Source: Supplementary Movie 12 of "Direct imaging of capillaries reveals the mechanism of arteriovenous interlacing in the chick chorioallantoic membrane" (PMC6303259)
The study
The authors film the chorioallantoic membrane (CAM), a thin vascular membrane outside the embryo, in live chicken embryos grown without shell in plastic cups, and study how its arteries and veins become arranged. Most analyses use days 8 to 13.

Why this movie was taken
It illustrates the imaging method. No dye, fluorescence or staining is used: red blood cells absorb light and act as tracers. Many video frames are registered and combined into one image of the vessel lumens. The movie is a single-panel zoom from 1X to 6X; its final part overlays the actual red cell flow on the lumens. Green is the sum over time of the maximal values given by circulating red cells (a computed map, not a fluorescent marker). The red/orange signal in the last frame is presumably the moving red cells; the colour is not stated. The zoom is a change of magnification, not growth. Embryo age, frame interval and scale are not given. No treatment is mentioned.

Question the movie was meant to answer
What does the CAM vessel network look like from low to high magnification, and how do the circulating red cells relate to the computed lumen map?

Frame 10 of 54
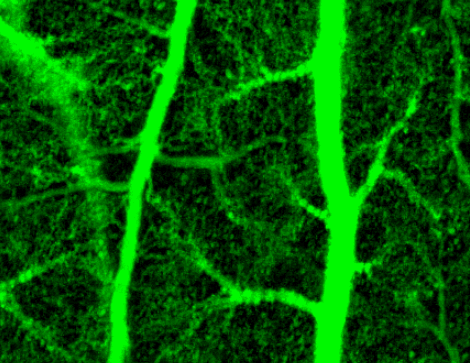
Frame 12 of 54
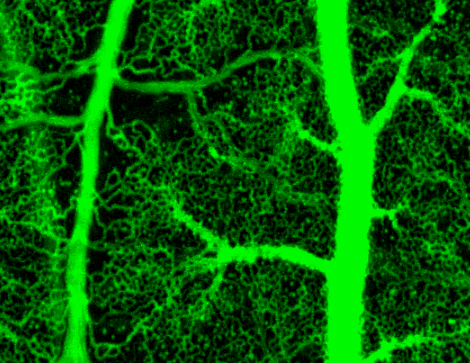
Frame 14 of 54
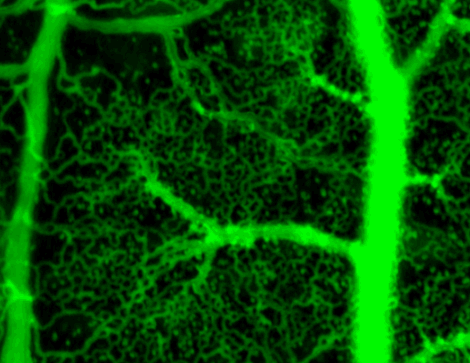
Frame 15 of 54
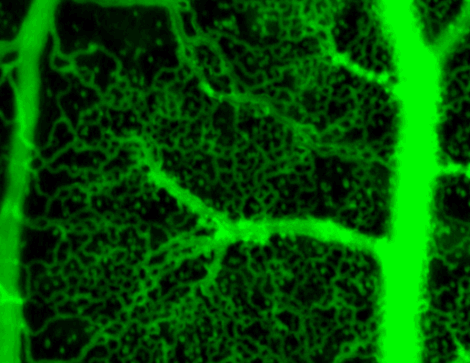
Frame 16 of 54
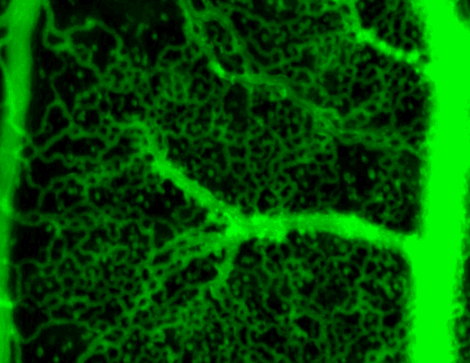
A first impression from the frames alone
Capillaries thin out beside one large vessel but crowd up to the other. Seen: gaps without recorded red cells flank the middle branch and the base of its smooth twig, while a tight mesh of tiny islands comes up to much of the neighbouring branch and its knobbly twigs. The contrast persists across successive magnifications. Inference: if the middle branch is a vein, its oxygen-rich blood may suppress nearby capillaries, the reverse of the retina, where capillary-free zones line arteries. Other CAM work reports capillaries thinning beside paths that merge into venules (PMC8669669). A sparse zone could also help keep new arterioles at a distance from veins, which bears on interlacing. Depth and low perfusion are not excluded.

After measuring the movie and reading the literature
Sparse capillaries beside one vein, not a rule
In one vessel pair of this chick membrane movie the capillary net is sparser beside a smooth vessel (probably a vein) than beside the artery facing it, but the outer sides of the same two vessels do not show it and none of three other movies measured shows it clearly.

Not tested: depth, unperfused capillaries, oxygen, change over time, and flow in the middle vessel. The general artery-vein rule came out against the claim.

The chick chorioallantoic membrane is a gas-exchange sheet whose veins carry oxygen-rich blood (established knowledge). The first reader saw a sparse bed beside a smooth middle vessel and a tight mesh against its knobbly neighbour, and suggested that venous oxygen thins capillaries.

The sparse bed is there in one vessel pair, on the walls that face each other. The strip beside the middle vessel is darker in frames 11-13 (0.47-0.52 against 0.30-0.34), with about a quarter to a third less capillary length in frames 12 and 13, but not in frame 11. The difference fades within about 40-60 pixels. It is patchy, two segments being 80-91% empty in frame 13. Frames 11-13 are one source image zoomed, and 14-16, judged only by eye, are another. Frame 8, an earlier image, gives no significant difference.

The outer sides disagree. There the two vessels are equally dark, and in frame 11 the artery's outer side has less capillary length. The middle vessel's own two sides do not differ significantly.

Vessel identity is inferred. Red cells move outward from the knobbly twig's junction along three channels at lag 1, so it is probably an arteriole; the trunk, the downward twig and lag 2 gave no confirmation. The middle vessel is then probably a vein, although the authors label a similar vessel in Fig 7b as an artery.

None of three other movies shows the pattern clearly. Movie 9 has equal gaps beside both vessel types (0.12 each, 0.03 far away). Movie 3, with the authors' labels, is reversed (0.02 against 0.08), though its venous paths are immature. Movie 1 is mixed: gaps not different (p=0.12), dark fraction higher beside the vein.

The source paper reports the opposite association, larger loops nearer arterioles, and attributes the gradient in Fig 7b to yolk versus albumin. Fig 3, also relevant, was not opened. Sparser mesh beside venular paths and enlarged islands beside established vessels are already described in this membrane (PMC8669669). Only the facing-wall contrast in one pair is left as new.

The best account is local mesh remodelling beside established vessels, an inference; depth and unperfused capillaries remain live rivals, because the map records only moving red cells. The retinal comparison is documented (PMC8329222), but nothing here tests oxygen. Endothelial labelling in depth, with vessels traced to the embryo, would settle it.

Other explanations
1) Depth: the vessel or its twig displaces the plexus, or capillaries lie at another level (about 18%). For: veins lie above arteries in CAM; vessels sink below the mesh. Against: fine round bodies look sharp in the gaps, but their own depth is unknown. 2) Capillaries present but without moving red cells, which the map cannot show (about 14%). For: the paper describes ill-perfused areas. Against: nothing decisive. 3) Oxygen-rich venous blood prunes capillaries (about 4%). For: direction on the facing sides; dark fraction in Movie 1; retinal periarteriolar zones attributed to oxygen (PMC8329222). Against: outer sides equal, Movie 9 equal, Movie 3 reversed (not like for like), patchy zone, no oxygen data. 4) Halo or saturation around wide vessels (about 4%). Against: the wider, more saturated trunk has the smaller gap.

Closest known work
Nearest: PMC8669669 (opened), chick CAM: lower capillary density beside preferential venular paths and enlarged islands beside established vessels. Same tissue, similar red-cell imaging, same kind of pattern. It does not compare vein with artery walls, and favours haemodynamic over hypoxic cues. Left as new: only the vein-artery contrast on facing walls of one pair, which did not hold elsewhere. PMC6303259 (source, opened): larger loops near arterioles, the opposite type. PMC8329222 (passages opened): human retina, periarteriole zones larger than perivenule, attributed to oxygen. PMC12061543 (listing only): automated segmentation of periarterial and perivenous zones.

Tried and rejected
Trunk and downward-twig flow directions: below null or inconsistent, not used. Frames 11-16 as independent repeats: rejected after registration. A plain artery-vein rule: not supported by outer sides or by Movies 3 and 9. Gross defocus: disfavoured by eye only. A first plotting script failed on a grey image, rerun. Three searches for perivenous sparse zones or artery-vein density in CAM found nothing closer; one on CAM oxygen and capillaries found nothing on this question.

